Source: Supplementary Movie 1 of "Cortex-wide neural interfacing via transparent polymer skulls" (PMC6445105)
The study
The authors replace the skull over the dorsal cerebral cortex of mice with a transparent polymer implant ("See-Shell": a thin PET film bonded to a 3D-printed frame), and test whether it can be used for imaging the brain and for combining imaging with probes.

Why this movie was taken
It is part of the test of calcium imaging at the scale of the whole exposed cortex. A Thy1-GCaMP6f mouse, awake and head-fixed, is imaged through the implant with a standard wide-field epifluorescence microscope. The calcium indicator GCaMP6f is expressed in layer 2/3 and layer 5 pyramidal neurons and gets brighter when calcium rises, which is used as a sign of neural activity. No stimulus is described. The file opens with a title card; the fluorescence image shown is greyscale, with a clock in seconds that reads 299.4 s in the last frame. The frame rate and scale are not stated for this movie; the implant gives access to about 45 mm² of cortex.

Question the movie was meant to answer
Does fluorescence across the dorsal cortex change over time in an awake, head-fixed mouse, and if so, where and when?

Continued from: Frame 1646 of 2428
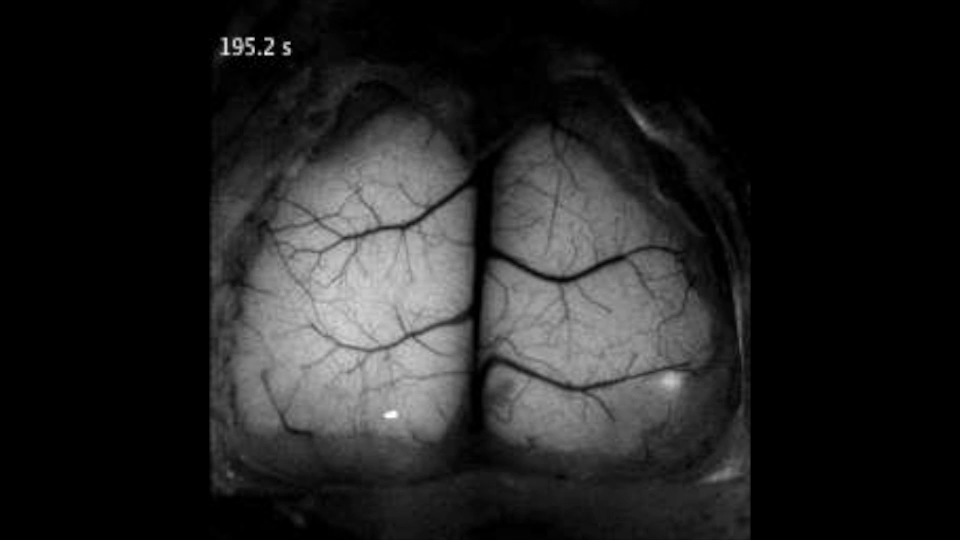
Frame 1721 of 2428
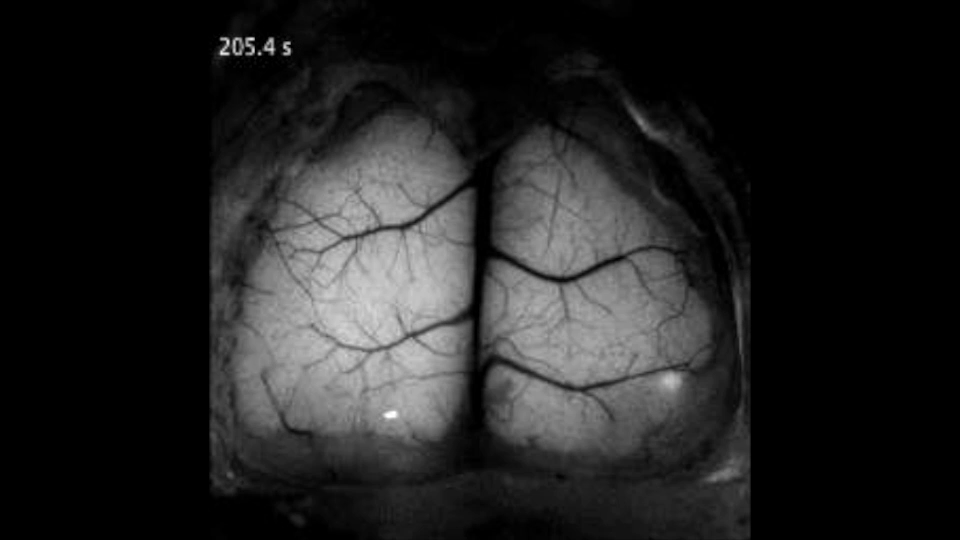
The pyramidal-cell populations remain near their lower level of activity for another 10 s. The GCaMP6f signal in the central left-hand territory may be marginally higher around 198.6 s and again at 205.4 s, between the two bridging veins, but neither change stands clear of ordinary fluctuation, and the opposite hemisphere is steady. Neither can be counted as a joint activation like those at 94.6 or 129.2 s.

With samples now only 1.4 to 2 s apart, a state of raised firing lasting several seconds, as possibly occurred around 75.8 to 81.2 s, would have been seen. This makes the quiet reading firmer than the sparser samples before 195.2 s could, although a volley lasting under a second might still fall between samples. A low plateau probably means ongoing firing and calcium clearance stay roughly balanced while shared thalamic and neuromodulatory drive is weak. The mouse may simply be still, but its behaviour is not shown. Surface vessels keep their calibre, so no large blood-volume change is evident either.

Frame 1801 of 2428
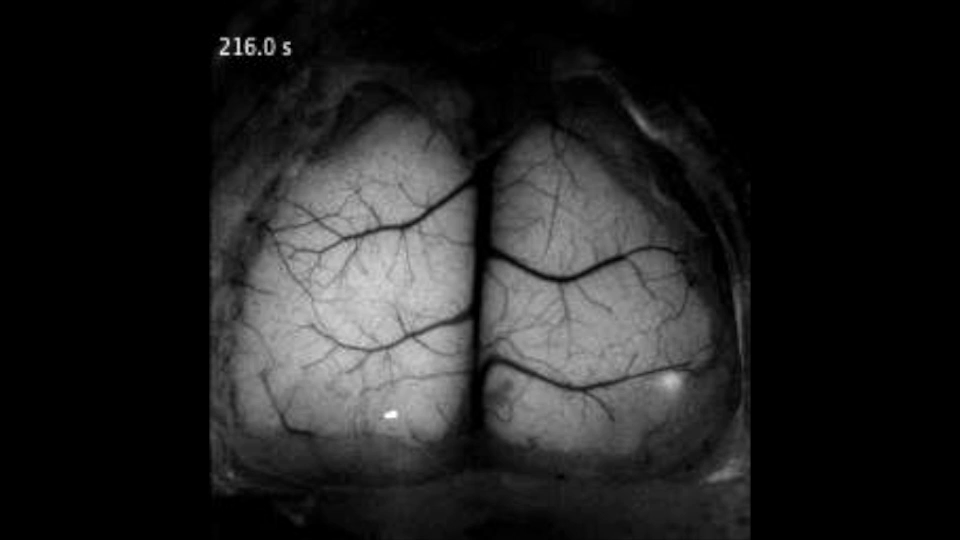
Pyramidal cells of both hemispheres break the quiet with a strong joint volley just after the interval begins. GCaMP6f in the central and anterior territories is near its low level at 205.4 s, up by about 25% on the left and 22% on the right at 206.0 s, still 17% up at 206.6 s and nearly gone by 208.0 s. Posterior, probably visual, cortex peaks one sample later than the core, at 206.6 s, with about 21% on the left and 13% on the right. Activity therefore seems to reach posterior cells after the limb territory, through corticocortical links or a separately timed input; a 0.6 s step cannot separate these.

So fast and symmetrical a rise fits synchronous firing under shared drive, perhaps a startle or a small movement, and ends a stretch of about 50 s that had held only minor events. From 208 to 211 s fine vessels over the core are several percent darker against the tissue, the delayed darkening expected of functional hyperaemia. Central GCaMP6f then stays near its low level through 216.0 s, apart from changes of a few percent. A steady signal does not mean silent cells, since neurons firing out of step would average to a nearly constant fluorescence.

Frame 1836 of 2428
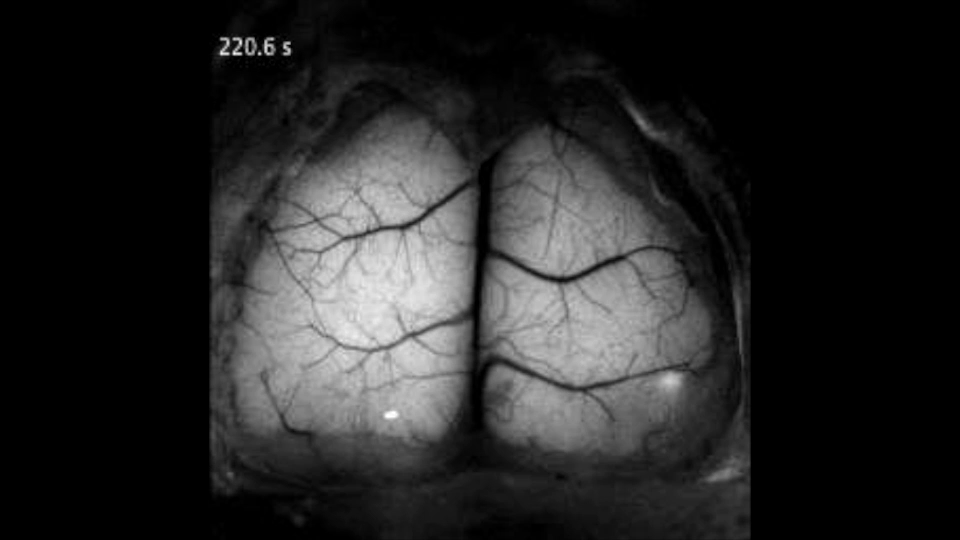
Pyramidal cells in the central territories of both hemispheres act together twice more, about 10 and 15 s after the 206.0 s volley. GCaMP6f rises from 216.0 to 216.6 s by nearly a fifth of its resting level on each side, is partly down by 217.4 s and low from 218.6 through 220.0 s, then jumps again by 220.6 s to about 18% on the left and 20% on the right. At 217.4 s, while the core is falling, posterior cortex is at its peak, the same core-then-posterior order as at 206.0 s.

Both rises take about 0.6 s or less, so calcium entry during a synchronous volley explains them better than blood volume. Separate volleys, with a return to the low level between them, support clustered bursts rather than one held state. Thalamic and neuromodulatory drive probably strengthened as the mouse moved or became more aroused, but behaviour is not shown. The same bilateral network is recruited at nearly the same place each time, so its readiness to fire together outlasted the quiet minute. Whether the latest volley ends as quickly is still open.

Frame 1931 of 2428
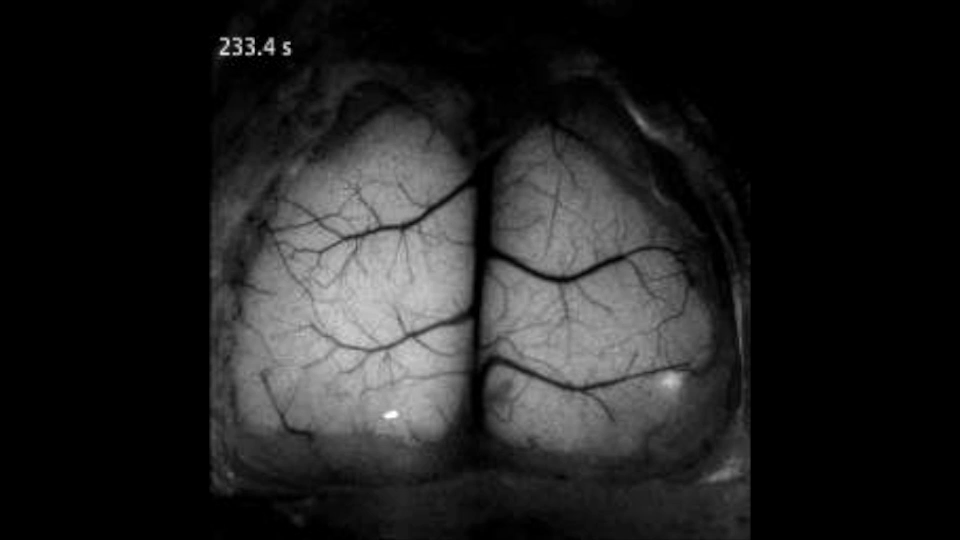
The pyramidal cells do not end this activation as quickly as the volley at 216.6 s. GCaMP6f climbs further in both hemispheres, to about 28% in each central territory at 222.6 to 223.4 s, with the anterior cortex just as strong and posterior cortex up by about 15%. It declines gradually to 15-19% by 226.6 s, then drops through 227.4 s and is near its low level from about 228.6 s through 233.4 s.

At 226.6 s the left core brightens slightly while anterior cortex is already dimming, and a smaller central patch also stands out across the midline, so the recruited area briefly shrinks toward its core before activity ends. Recurrent connections and thalamic input may sustain that core longest as shared drive weakens, perhaps when movement or arousal eases, but behaviour is not shown.

Elevation at every sample for more than 6 s outlasts GCaMP6f decay from one volley, so firing must have continued or repeated. Like the long states at 72.6 and 144.0 s, it is followed by a faint undershoot with slightly darker fine vessels, so delayed hyperaemia probably deepens the late dimming.

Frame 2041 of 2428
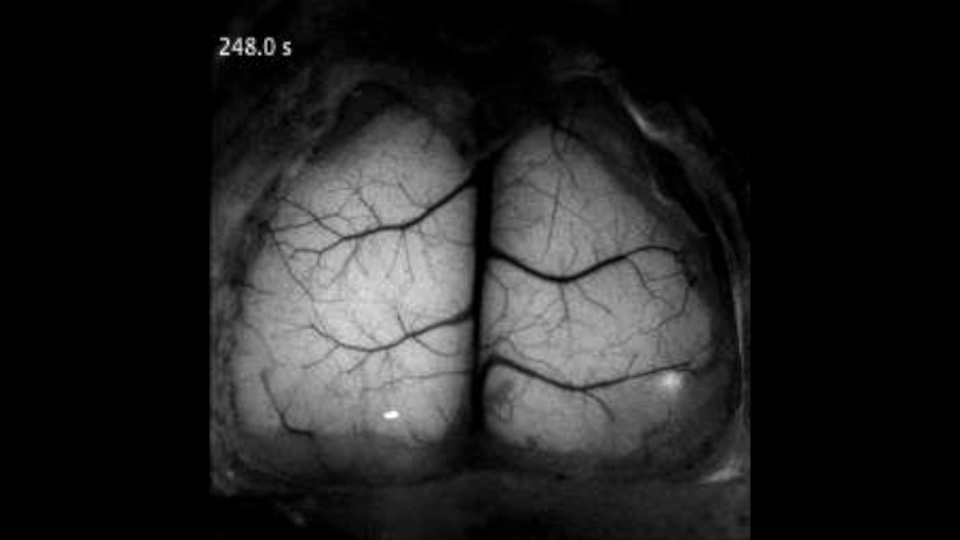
Pyramidal cells in both hemispheres stay near their low level for some seconds after the 220.6 to 226.6 s activation, then become mildly and intermittently active. Central GCaMP6f changes little from 233.4 through 240.6 s and fluctuates at about 6-7% on the left, slightly less on the right, between 241 and 244 s. It falls back almost to the low level near 244.6 s, then rises briefly by about 10% on both sides at 245.4 s and subsides by 247 s. At 248.0 s it is up again by 6-7%. The gain is concentrated in the medial-central core, with little change laterally or, at 245.4 s, in front of the anterior bridging vein.

The returns to the low level show separate small volleys rather than one lasting rise, and their speed and bilateral symmetry favour calcium over blood volume or lamp drift. They are less than half the size of the 222.6 s activation, so they probably reflect partial recruitment of the network's core by weak shared drive. A similar mild medial rise came just before the 129.2 s activation, so the network may be close to fuller recruitment, but none is seen yet.

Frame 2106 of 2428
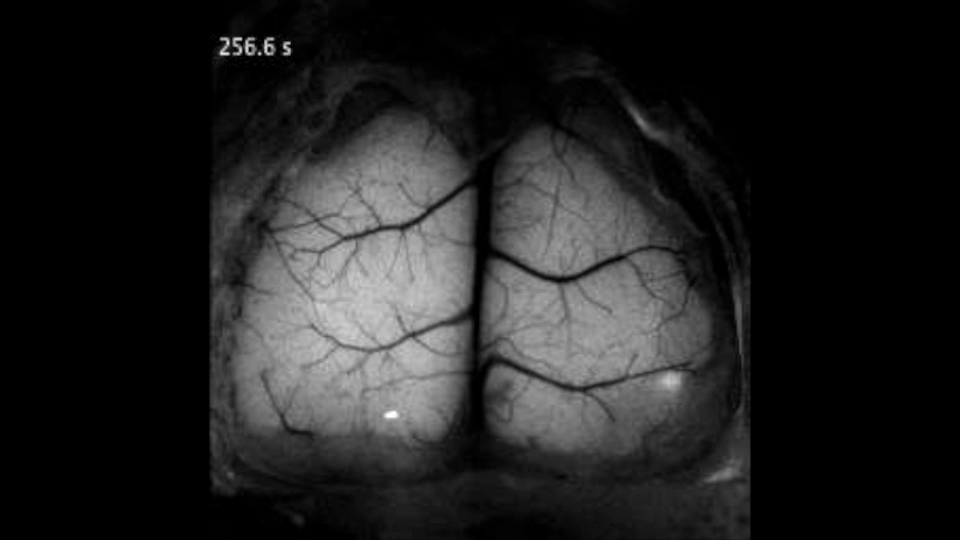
The pyramidal cells of both hemispheres pass from small volleys into a strong, brief joint activation, then return toward the low level. GCaMP6f in the central core jumps between 248.0 and 248.6 s to about 25% on the left and 20% on the right. Anterolateral cortex on the left and posterior cortex on both sides are strongest one sample later, at 249.4 s, when the core is already declining. The signal halves by about 250 s and is within a few percent of its low level from 251.2 through 256.6 s.

The core-first order resembles that at 46.4 and 206.0 s, which suggests that recruitment starts in the medial-central territory and reaches anterolateral and posterior cells through recurrent and corticocortical links, or that thalamic inputs arrive there at different times. The rise within 0.6 s and the fall over about 2 s fit a short volley, or a few close together, followed by calcium clearance. The small medial event at 245.4 s and the mild rise at 248.0 s came first, as one did before 129.2 s; growing background drive, perhaps from arousal or preparation to move, might explain this, but other small events led to nothing larger.

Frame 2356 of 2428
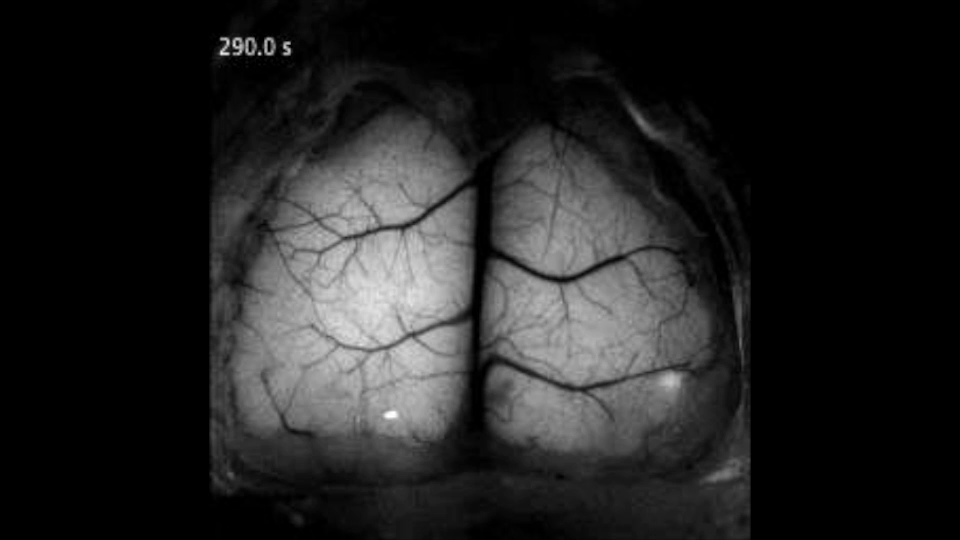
Pyramidal cells stay near their low level for most of this interval and then their central core becomes active in both hemispheres. GCaMP6f changes little from 256.6 s until about 268 s. Then a local signal appears in left anterolateral cortex alone, around 269 s; left posterior cortex brightens at 270.0 s, and a bilateral medial and central rise of about 8-9% follows at 270.8 s, over within a second. The left anterolateral patch brightens alone again at about 285 to 287 s.

At 288.8 s activity rises by 7-9% across central cortex on both sides. It then narrows: at 290.0 s a medial-central core is up by about 11% on the left and 10% on the right, between the bridging veins, while frontal and lateral cortex lie slightly below their usual level. A lamp change could not brighten matching cores and dim their surroundings. The pattern suggests input confined to the trunk and hindlimb representation, perhaps from a postural adjustment, possibly with inhibition or blood absorption around it. A symmetrical core rise of this kind has come shortly before a fuller activation in earlier events, and has also occurred alone, so its outcome is open.

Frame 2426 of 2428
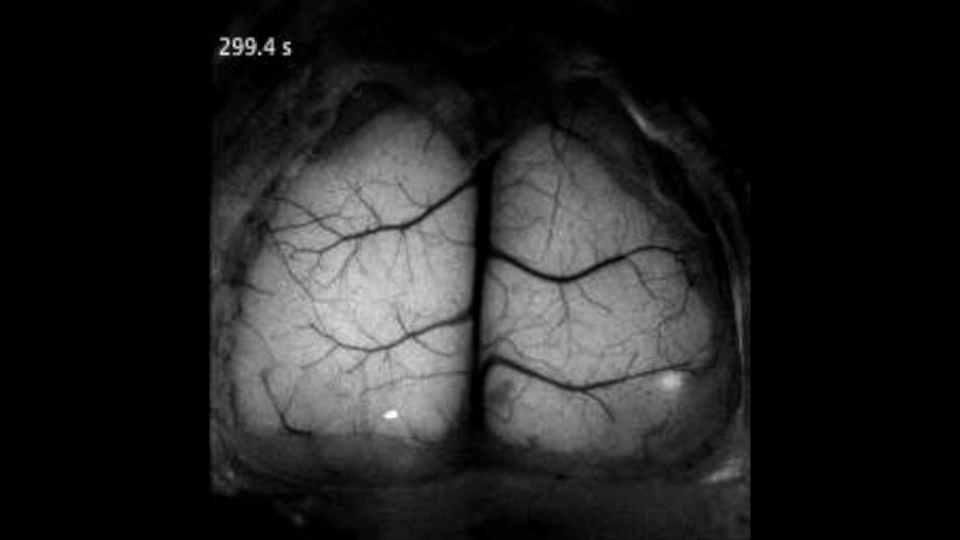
The pyramidal cells of both hemispheres pass from the focal core activity at 290.0 s into a wider joint activation, then return to the low level. At 290.8 s GCaMP6f reaches about 19% on the left and 17% on the right in the central territories, 22% in left anterolateral cortex and some 17% and 11% in left and right posterior cortex, so the core rise was an early phase and not the tail of an event. The core is partly down by 291.4 s and within a few percent of its low level by about 294 s. Recurrent and thalamic drive probably widened recruitment from the trunk and hindlimb core to forelimb and visual areas; synchronous firing then stopped and pumps and exchangers cleared the calcium.

From 294.8 to 299.4 s there are only small rises, including one of up to 9% in left anterolateral cortex near 296.7 s. Across the movie, cortical fluorescence does change, as repeated, roughly bilateral activations of one probable limb-trunk sensorimotor network, some brief and some held for 6-9 s, with variable posterior and frontal involvement. Movement or arousal probably gates them, but without behavioural or haemodynamic measurements that remains a guess.

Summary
Pyramidal cells in this awake cortex repeatedly fire together in both hemispheres; calcium entry brightens GCaMP6f and clearance dims it. The title card carries no data. The network is centred on probable limb and trunk sensorimotor cortex and rises by about 10-30%, with nearly the same fractional course on the two sides (correlation 0.98). Four states last several seconds: from the start to about 9 s, 72.6-82 s, 144.0-152 s and 220.6-227 s. Volleys lasting about a second or two occur at 13.8, 18.4, 35.2, 46.4, 49.8, 94.6, 129.2, 206.0, 216.6, 248.6 and 290.8 s; weaker events include 26.4-29, 117.8 and 245.4 s. Only small rises occur from about 155 to 205 s. Posterior, probably visual, cortex joins most strongly at 144.0 and 148.6 s, and frontal cortex rises alone at about 84-94 s. Fine vessels over the active territory darken by about 5% some 1.3-2 s after brief volleys, so blood volume probably follows the activity.

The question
Fluorescence does change, and the movie shows when and broadly where. Rises within one 0.6-0.8 s sample are too fast for blood volume, which in awake mice given whisker stimulation darkens the cortex about 1.4 s after onset (PMC5003860). Return to the same low level throughout rules out bleaching, and regional differences rule out lamp drift. The left-hand hemisphere only looks more active because its resting fluorescence is higher. Slight undershoots after long states probably include blood absorption. Area names are inferred from position; samples about 0.67 s apart cannot resolve left-right lags or wave speed, and behaviour is not shown.

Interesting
1. Matching territories rise together on the two sides. Shared thalamic or neuromodulatory drive, callosal coupling or two-sided movement could do this. In barrel cortex, interhemispheric correlation falls during whisking (PMC8253780), so symmetry during supposed movement would favour common drive. Confidence is high for the symmetry, low for its cause. Silence one hemisphere, and film both sides of the body.

2. The four long states begin about 71-77 s apart, counting the first from the start of the record, when it may already have been under way. They could be locomotion bouts or slow arousal cycles. The paper's second movie shows a head-fixed mouse moving in bouts roughly accompanied by brighter two-photon signal, although brain motion may contribute. Confidence is low for any rhythm and moderate for a link to movement. Record longer with treadmill and pupil signals.

3. Recruitment sometimes has an order. A medial-central core is active before the wider event at 290.8 s, and mildly before 129.2 s; posterior cortex peaks one sample after the core at 46.4, 206.0, 216.6 and 248.6 s. Corticocortical spread or staggered thalamic input could explain this. Confidence is moderate. Use full-rate, haemodynamically corrected traces, and briefly silence the core at onset.

